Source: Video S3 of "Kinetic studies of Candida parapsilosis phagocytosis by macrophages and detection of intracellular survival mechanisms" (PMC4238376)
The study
The authors add Candida yeasts of three species to mouse or human macrophages and film them live by spinning disk confocal microscopy (40x oil objective, 37°C, 5% CO2) for up to 6 h, to compare how the phagocytes deal with each species.

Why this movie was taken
It is one of a set of example movies of single encounters, here with the pseudohypha (elongated) form of the fungus. The macrophages are the mouse line J774.1 (one figure legend says J774.2). The fungus is live C. parapsilosis CLIB 214 carrying GFP under a constitutive promoter, so fungal cells are green; the macrophages are seen in the grey transmitted-light image. The methods also mention LysoTracker Red for acidic compartments, but no red is evident in the two frames checked. Single panel. The counter at upper right runs from 0 to 299 over 300 frames; the matching figure gives such numbers in minutes, so probably 1 min per frame. Scale bar 10 µm.

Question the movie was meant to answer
How do a macrophage and a C. parapsilosis pseudohypha behave when kept together, and over what time?

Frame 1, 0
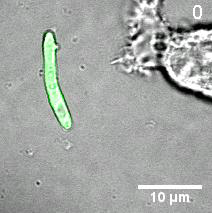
A J774 macrophage and a live *C. parapsilosis* pseudohypha share a dish but have not yet met. The fungus is an elongated cell, about 16 µm long and 2 µm wide, enclosed in a rigid wall of mannan, β-glucan and chitin. It makes GFP constitutively, so signal through its cytoplasm shows that it is intact and expressing; small dimmer patches, especially near one end, are probably vacuoles that exclude the protein. A small bump on its flank near the other end may be a young bud.

In other work, macrophages recognise such walls through receptors including dectin-1 and mannose receptors. Binding triggers actin-driven extension of membrane around the particle, and the sealed phagosome then acidifies by fusing with lysosomes. Shape matters: J774 macrophages took up *C. albicans* filaments faster end-on (about 5.5 min) than side-on (about 9.5 min), while length slowed them only beyond about 20 µm (PMC3305454). The fungus can also keep growing or budding, so the film tests whether the macrophage finds, engulfs and contains it, and how quickly.

At present the macrophage, only partly in view, has a granular body and a ruffled, spiky protrusion whose nearest point lies about 8 µm from the fungus's flank. That shape suggests active, probably exploratory membrane, but one frame cannot show movement or whether it has sensed the fungus.

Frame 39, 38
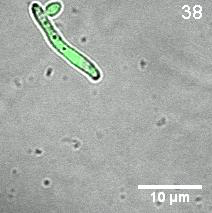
The fungus grows while the macrophage moves away. The macrophage's ruffled front first pushes about 2 µm forward, to clock 2, then withdraws about 11 µm by clock 6, and the cell has left the view by about clock 19, with no contact visible. It has probably turned its actin-driven protrusion elsewhere, so this passing approach does not look like pursuit. Faint streaks where it stood may be retraction fibres.

The pseudohypha, meanwhile, builds a bud. The flank bump seen at the start was probably its beginning: at the same site a bud is clear by clock 8 and by clock 38 is an oval about 2.6 µm long, filled with GFP. The mother stays near 16 µm, so growth is going into the daughter; in related yeasts, septins mark the neck and actin cables carry wall-building vesicles into the bud. The oval shape suggests a yeast-like daughter.

The fungus also swings by about 50° between clocks 0 and 5, then turns partly back by clock 7, while nearby debris stays put. It was probably pushed passively by fluid, since *Candida* cannot swim.

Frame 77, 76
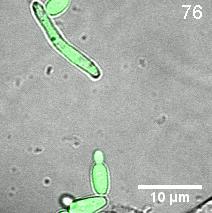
The fungus keeps growing unchecked, and a second group arrives near a macrophage. The original pseudohypha still directs growth into its daughter: the bud lengthens from about 2.6 to at least 4 µm and widens, partly beyond the view, while the mother stays near 16 µm. Continued GFP and expansion argue that it is healthy and still untouched.

From clock 57 a chain of elongated, GFP-filled cells enters, joined end to end at narrow constrictions, as in pseudohyphae whose daughters stay attached after cytokinesis. Its end cell, about 5 µm long, enlarges its own bud from about 1 to 2 µm between clocks 63 and 76.

The chain swings at its joints, its end cell turning roughly a quarter circle, far too fast for growth. Ruffled macrophage membrane lies beside its lower part by clock 76, so a macrophage may be pulling the hidden end, but flow could do the same. Neither attachment nor engulfment is visible yet.

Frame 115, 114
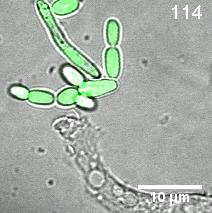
The macrophage now reaches for the chain, but its advance seems to push the target rather than capture it. Its ruffled front extends into a long arm, mostly after clock 101. Thin membrane folds reach the chain's branch point around clocks 89 and 108, probably brief contacts, yet by clock 114 a small gap remains and no phagocytic cup has formed.

The chain moves about 18 µm away from the macrophage, quickly to clock 89, slowly to 101, then quickly again as the arm lengthens. That timing favours pushing over the pulling I suggested earlier, although flow could contribute. The chain ends up beside the original pseudohypha, which barely moves.

The fungus keeps growing: the end bud doubles to about 4 µm, and three other buds enlarge together. Their white look is probably out-of-focus refraction, not GFP loss.

Clear vacuoles up to about 2.5 µm fill the arm; lacking GFP, they are probably macropinosomes made by ruffling.

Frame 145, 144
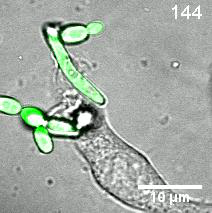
The macrophage moves from probing to firm engagement and now draws the pseudohypha in. Until about clock 138 its ruffles touch the chain's branch point and fall back, while the cell body flows into the arm, which broadens from about 4 to 10 µm. Between clocks 140 and 142 the chain and the pseudohypha, lying against each other, shift together about 3–4 µm toward the macrophage while nearby debris stays put. By 143 the chain has flipped to the macrophage's side, partly tilted out of focus, and the pseudohypha is left with membrane folds along both flanks. Retrograde actin flow acting through bound receptors could generate this pull, so pushing alone no longer explains the encounter. A sealed phagosome is not visible.

The fungus is not arrested. The daughter carries its own GFP-filled bud, visible from about clock 118 and now about 2.5 µm long. The mother is probably making a second bud too, about 1 µm from the same end: a bright refractile spot there widens from about 0.8 to 1.4 µm between clocks 116 and 136, as expected if a bud grows along the line of sight, out of the focal plane.

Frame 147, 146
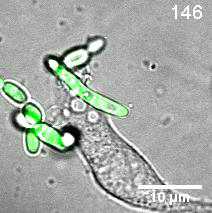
The macrophage is now hauling the pseudohypha in and turning it across its front. The daughter-bearing end comes about 5 µm closer in 2 min, the free tip slides about 4 µm outward past the cell's edge, and the fungus rotates by roughly 20°. Nearby debris hardly shifts, and membrane folds still grip both flanks, so actin-driven retraction of bound membrane, probably with myosin, explains this better than flow. That strengthens the pulling interpretation. Meanwhile the chain is displaced a few micrometres to the macrophage's side, perhaps pushed by the same movements.

Where folded ruffles stood, clear round vacuoles about 2 µm wide appear within a minute and persist, with a fainter one near 3 µm. They are probably new macropinosomes, made as ruffles fold back and seal around fluid.

Capture is not yet enclosure: the fungus meets the cell side-on, an awkward geometry for a phagocytic cup, and its tip and daughter remain outside. The mother keeps its GFP; the daughter's paler look is probably out-of-focus tilt.

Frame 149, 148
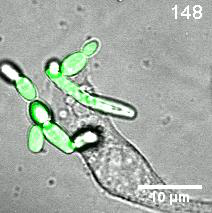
The macrophage now has two targets at its front: the chain's terminal bud swings across its edge and lies over its body. The bud pivots at its narrow neck, first pointing along the arm at clock 147, then turning over the cell by 148, while the chain shifts 1–2 µm inward and straightens. Because the chain now moves toward the macrophage, bound membrane is probably drawing it in, so the pushing I suggested at clock 146 fits less well. The bud's strong out-of-focus refraction suggests it rests above the cell rather than in a phagosome.

The pseudohypha slows: its daughter-bearing end comes only about 1 µm closer, and the free tip slides a similar distance outward and tilts. A membrane fold still crosses its middle. The daughter and its bud, back in focus, show GFP, supporting tilt rather than loss.

The larger clear vacuoles are no longer distinct and smaller ones appear nearby, so these probable macropinosomes may shrink or move quickly, though defocus could hide them.

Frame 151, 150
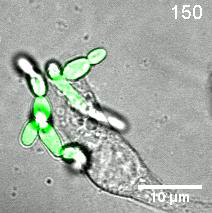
The macrophage now seems to spread its membrane along the pseudohypha rather than just hold its middle, a step toward enclosure. The membrane edge that crossed the fungus about 8 µm from its free tip lies roughly 4–6 µm from it by clock 150, and the macrophage's front fills in along both flanks. The free tip swings about 2–3 µm toward the cell, lining the fungus up with the arm. Actin pushing membrane along the wall while bound membrane retracts could do both, though the tip's upward tilt makes the covered length uncertain. The tip and the GFP-filled daughter stay outside.

The chain's terminal bud swings back to the macrophage's edge by clock 149 and then stays, so its place over the body was brief and not capture. The chain's far end shifts 2–3 µm toward the arm, so it may still be tethered.

A clear vacuole about 2 µm wide appears beside the fungus within a minute, probably a macropinosome that swelled or fused.

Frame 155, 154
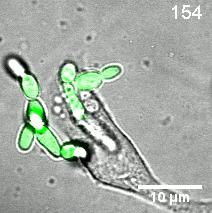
The macrophage turns the pseudohypha end-on and draws its free tip inside the cell outline, the closest it has come to engulfment. The tip projects past the cell's flank until clock 151, reaches the margin by 152 and lies inside by 153, about 4 µm from its starting place. The fungus swings nearly 20° to align with the macrophage's long axis, and the cell margin now runs smoothly outside the tip. Bound membrane pulled by actin and probably myosin, while the margin spreads past the tip, could do this. It also solves the side-on geometry: a long particle goes in more easily tip first. The tip still refracts strongly out of focus, so it may lie over the cell rather than in a sealed phagosome.

The daughter and its bud stay outside, GFP-filled. Beside them, the refractile spot at the mother's outer end tips into focus between 152 and 154 as a rounded, GFP-filled cell, which supports its being a second bud. Round GFP-free spots stand out in the mother, probably fungal vacuoles, though refocusing may have revealed them. Macrophage vacuoles 1–2 µm wide now flank the fungus, probably macropinosomes.

The chain's terminal bud stays at the macrophage's edge while its far end drifts about 1 µm away, so only the pseudohypha is being drawn in.

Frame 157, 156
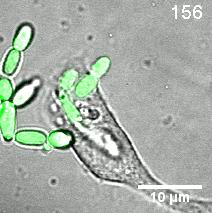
The macrophage draws the mother deeper and begins to tuck in the daughters behind it. The rounded cell at the mother's outer end now shows itself as a second bud, a GFP-filled oval about 3.4 µm long joined at a constriction just short of the mother's tip. It hinges at that neck, its angle to the mother widening over 2 min from about 25–30° to 55–60°, while the mother keeps only the gentle curve it had from the start. In *C. albicans*, macrophages fold long hyphae by actomyosin force, often at septa (PMC8053999); here the flexible joint is a bud neck, and the mother's shaft is not visibly folded.

The mother's free tip moves about 1–1.5 µm deeper. The first daughter's base and the flanking vacuoles also move inward by about 1.5–2 µm, consistent with actomyosin drawing bound membrane and cargo back together. The first daughter swings roughly 35° toward the arm's axis, and the macrophage margin reaches its junction with its own bud. A gap opens between its base and the mother, so their neck may be parting. GFP persists where the cells are in focus, but a closed phagosome is still not evident.

The chain rolls and swings outward, mostly after clock 155, while its terminal end stays at the margin, so it is probably tethered there. The roll reveals a small bud on its side branch.

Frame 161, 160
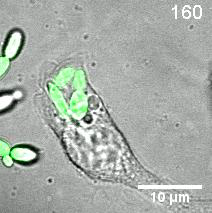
The macrophage packs both daughters against the mother and now seems to enclose the whole fungus, so engulfment is probably complete or nearly so. Between clocks 156 and 159 the first daughter and its bud, still protruding before, move 3–4 µm inward and swing alongside the mother, while the second bud pivots on its neck until it lies about 80° from the mother's axis; then movement nearly stops. The parts in focus form a bundle about 8 µm long, and a thin ruffled sheet extends beyond them. Actin-driven spreading at the rim, with actomyosin contraction behind it, could produce this.

The first daughter's base now lies about 7 µm along the mother from the tip beside which it budded, having been attached only about 2 µm from it. Their neck has therefore probably parted, whereas the daughter still holds its own bud. GFP persists in every part in focus, arguing against gross rupture. The mother's inner half, a bright out-of-focus rod at 156–157, is lost in the cell body's texture, so its enclosure is inferred. Phagosome sealing and acidification are not visible.

A round vacuole about 2 µm wide appears beside the daughter by clock 158, probably a macropinosome. The chain separates from the macrophage by clock 159 and sits about 4 µm away by 160, so any tether I inferred was weak and has been lost.

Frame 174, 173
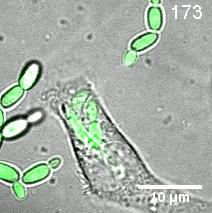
The macrophage, now loaded, draws back with its cargo. The front and the packed fungus retreat together by about 3.5 µm, slowly until clock 166 and then faster, while nearby debris holds still. The bundle stays about 2 µm behind the leading edge, so the whole front is retracting rather than the phagosome moving deeper. The body shifts toward the narrow tail, which thickens, and spiky threads, either retraction fibres or new ruffles, appear along one flank. The cell is perhaps repolarizing through actomyosin contraction.

A faint rod emerges behind the bundle from about clock 171, in line with the mother. It is probably the mother's inner half coming back toward focus, though still outside the plane that shows GFP well.

The engulfed cells show no clear growth or new bud. Their GFP turns patchy, but focus also shifts by clock 173, so I would not read this as killing or digestion.

Outside, growth continues: the chain's terminal cell starts a bud around clocks 162–164 that reaches about 2 µm by 173, and its neighbouring buds enlarge. Confinement might slow the captured fungus, but 13 min is short. Another chain drifts in from clock 163 but remains several micrometres from the macrophage.

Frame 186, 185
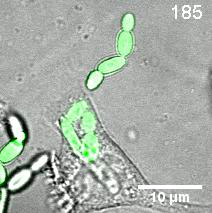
The macrophage keeps the packed fungus near its tip while sending new protrusions toward more prey. Its frontal ruffles probe toward the original chain until about clock 179, then subside as actin-rich ruffling builds on the flank below, where the spiky threads stood; those threads were therefore probably early ruffles. A loop of membrane reaches near the chain's outer bud by 181, and a broad ruffled sheet lies beside it by 185. The chain swings several micrometres past the flank, perhaps drifting; no cup encloses it. Ruffled membrane also shows on the chain's far side around 179–181, probably from a second macrophage mostly out of view.

The engulfed fungus moves only about 2 µm further back. Its GFP fills the parts in focus evenly again by clock 175, supporting focus as the cause of the earlier patchiness, and no clear growth is visible. The rod behind the bundle sharpens and runs in line with the mother, so it is most likely the mother's inner half with little GFP in the focal plane. Phagosome acidification remains unknown.

Outside, buds keep lengthening, including the chain's outer bud to about 3 µm. The second chain moves 6–7 µm closer, ending near the macrophage's tip without visible capture, probably carried by fluid.

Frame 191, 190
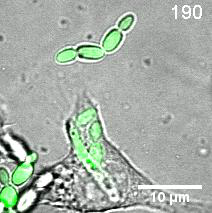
The macrophage briefly catches part of the original chain while still carrying the pseudohypha. Its flank ruffles reach the tip of the chain's outer bud by clock 186–187 and run along one side at 188. The bud moves in over them at 189, and by 190 membrane lines both sides. Bud and attached cells shift about 3 µm, mostly after 188, and the macrophage margin draws into a taut, concave edge between arm and chain. Receptor-bound membrane under actomyosin tension could do this. However, ruffles of what is probably a second macrophage reach the chain's other side at the same time, at 189–190, and may be pushing or pulling it instead. A sealed phagosome is not evident, and the chain's other cells remain outside. They roll, bringing another small GFP-filled bud into clear view.

The second chain swings away within the last minute, ending about 6 µm from the macrophage's tip, so proximity alone did not secure capture.

The engulfed fungus moves back about 1.5 µm, leaving a narrow, pointed front. Its GFP persists without clear growth; sharper gaps between its parts probably reflect refocusing.

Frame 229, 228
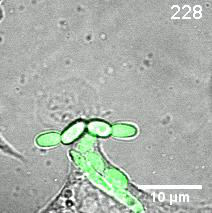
The macrophage loses the original chain and meets another target while still carrying the pseudohypha. The chain slides off the flank at 191–193 as a ruffled sheet, probably a second macrophage's, advances along its other side, and it leaves the view by 194 with only trailing ruffles left behind; the grip at 190 did not hold. The front retreats about 4 µm, yet by 228 a thin ruffled sheet, probably actin-driven, spreads beneath and beyond the second chain. That chain drifts in to the tip by about 203–209, lingers, then lies across it after 222; enclosure is not evident.

The rod behind the bundle shows GFP by about 206 and runs straight on from the mother, a piece about 14–15 µm long. So the mother's inner half has tilted back into focus inside the macrophage, and the mother was carried in essentially unfolded. The rounded daughter cells look somewhat wider, mostly after 209, the largest reaching about 3 µm, so they may be growing or swelling inside, although focus and tilt contribute. GFP persists, with no sign of killing. Outside, the second chain's end bud lengthens from about 3 to 4 µm by 203.

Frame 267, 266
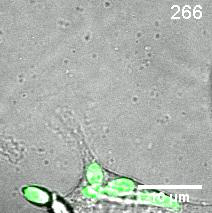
The macrophage loses the second chain and swings its cargo around as its front collapses. The chain, resting across the tip until about clock 241, has pivoted to one side by 247 and moves down the flank by 253. No membrane closes around it, so the sheet beneath it gave contact without capture. By 266 it lies tilted near the flank, and contact is unclear.

The sheet narrows into an arm holding small clear vacuoles by 253, then thins to a faint, frayed arm that remains extended. Actin-driven spreading has probably given way to actomyosin retraction there, with adhesion holding the arm's end.

The engulfed mother retreats about 6–7 µm and turns roughly 30°, while the margin stretches over it. It still measures about 14–15 µm, near its starting length, and stays a single rod. The second daughter pivots outward at the mother's tip into the arm's base, so the parts of the bundle can move separately. The first daughter's smaller bud slips against the mother after about 260 and is no longer clearly separate. The parts that can be resolved keep GFP, but no further growth is clear; after about 100 min inside, the fungus shows no obvious destruction.

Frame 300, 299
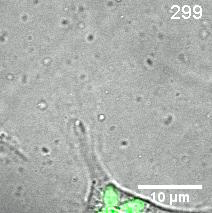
The macrophage keeps drawing its body and cargo away while a thin arm stays anchored behind, so the former front now behaves like a trailing tail. The captured daughters move about 4–5 µm further back, mostly between clocks 272 and 288. The arm's tip shifts less, leaving a longer stretch between them, and its frayed end narrows to a rounded tip by 299. The margin between arm and body remains smoothly concave, as expected if actomyosin tension pulls against lasting adhesions.

The second chain is out of view by 272, so no capture of it was seen.

About 140 min after apparent enclosure, the two daughters still in view keep GFP and their outlines, without clear growth or new buds. Most of the mother has left the view. The film thus ends with probable containment, but shows neither killing nor escape; phagosome sealing and acidification remain untested, and GFP alone cannot prove viability.

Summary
Macrophages capture fungi by extending actin-rich membrane, binding the wall and pulling with cortical force; *C. parapsilosis* meanwhile keeps budding. Here one macrophage withdraws by clock 6 without contact, and the pseudohypha builds a daughter that itself buds by about 118, then a second bud at the same end (from about 116). From about 89, macrophage ruffles repeatedly touch a branched chain. At 140–142 chain and pseudohypha are drawn together toward the macrophage, and firm engagement of the pseudohypha is visible at 143–144. The macrophage then pulls and rotates it, draws the free tip inside its outline by 153, and packs the daughters against the mother by 159–160. The bending at 154–160 is the second bud hinging at its neck; the mother stays essentially straight, while the first daughter's neck probably parts. The loaded macrophage contacts two free chains between 181 and 253, but no completed capture is seen; the first slides away at 191–193 beside what is probably a second macrophage. From 241 it draws the cargo back, leaving a thin arm behind. At 299 the visible fungal cells retain GFP. Molecular roles come from other work; receptors, actin and myosin were not imaged.

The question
The movie answers this partly. Assuming 1 min per count, the macrophage takes roughly 15–20 min from first pull (140–144) to apparent enclosure (159–160), after probing the neighbouring chain intermittently for about 50 min. That is slower than the mean 9.5 min J774 macrophages took for side-on *C. albicans* filaments (PMC3305454), but this is one cell. It pulls a long fungus side-on, turns it end-on (144–154) and packs its daughters alongside (154–160). It then carries it for about 140 min without visible escape or obvious destruction (160–299). Before capture the fungus grows and buds (0–144); afterward no new bud is clear. Phagosome sealing, acidification and fungal survival are not established, most of the mother leaves view by 299, and one encounter cannot give a typical time.

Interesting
1. The macrophage captures the pseudohypha but not the chains it touches (89–142, 181–193, 222–253). Branching, exposed ligand, weak adhesion, cargo load or, at 189–193, competition with a second macrophage might explain this. Contact without visible capture is fairly certain, its cause is not. Compare straight and branched fungi, loaded and unloaded macrophages, and receptor blockade.

2. Captured cells show no clear new buds while free chains keep budding, yet the daughters look slightly wider after 209. Confinement cannot simply forbid budding, because yeasts taken up in another movie of this study bud inside the macrophage. Confidence in any restraint is low, because focus and tilt change. Test with 3D volumes, a septin marker, and regrowth after macrophage lysis.

3. Bud necks, rather than the mother's shaft, seem to give way during uptake. The first daughter's base goes from about 2 to about 7 µm from the mother's tip (100 to 160), while the second bud stays attached and pivots through about 50° (154–160). Macrophage force might break necks that have finished dividing and merely bend younger ones. Parting is moderately certain, its cause is not. Test with a septum or chitin stain and myosin II inhibition.

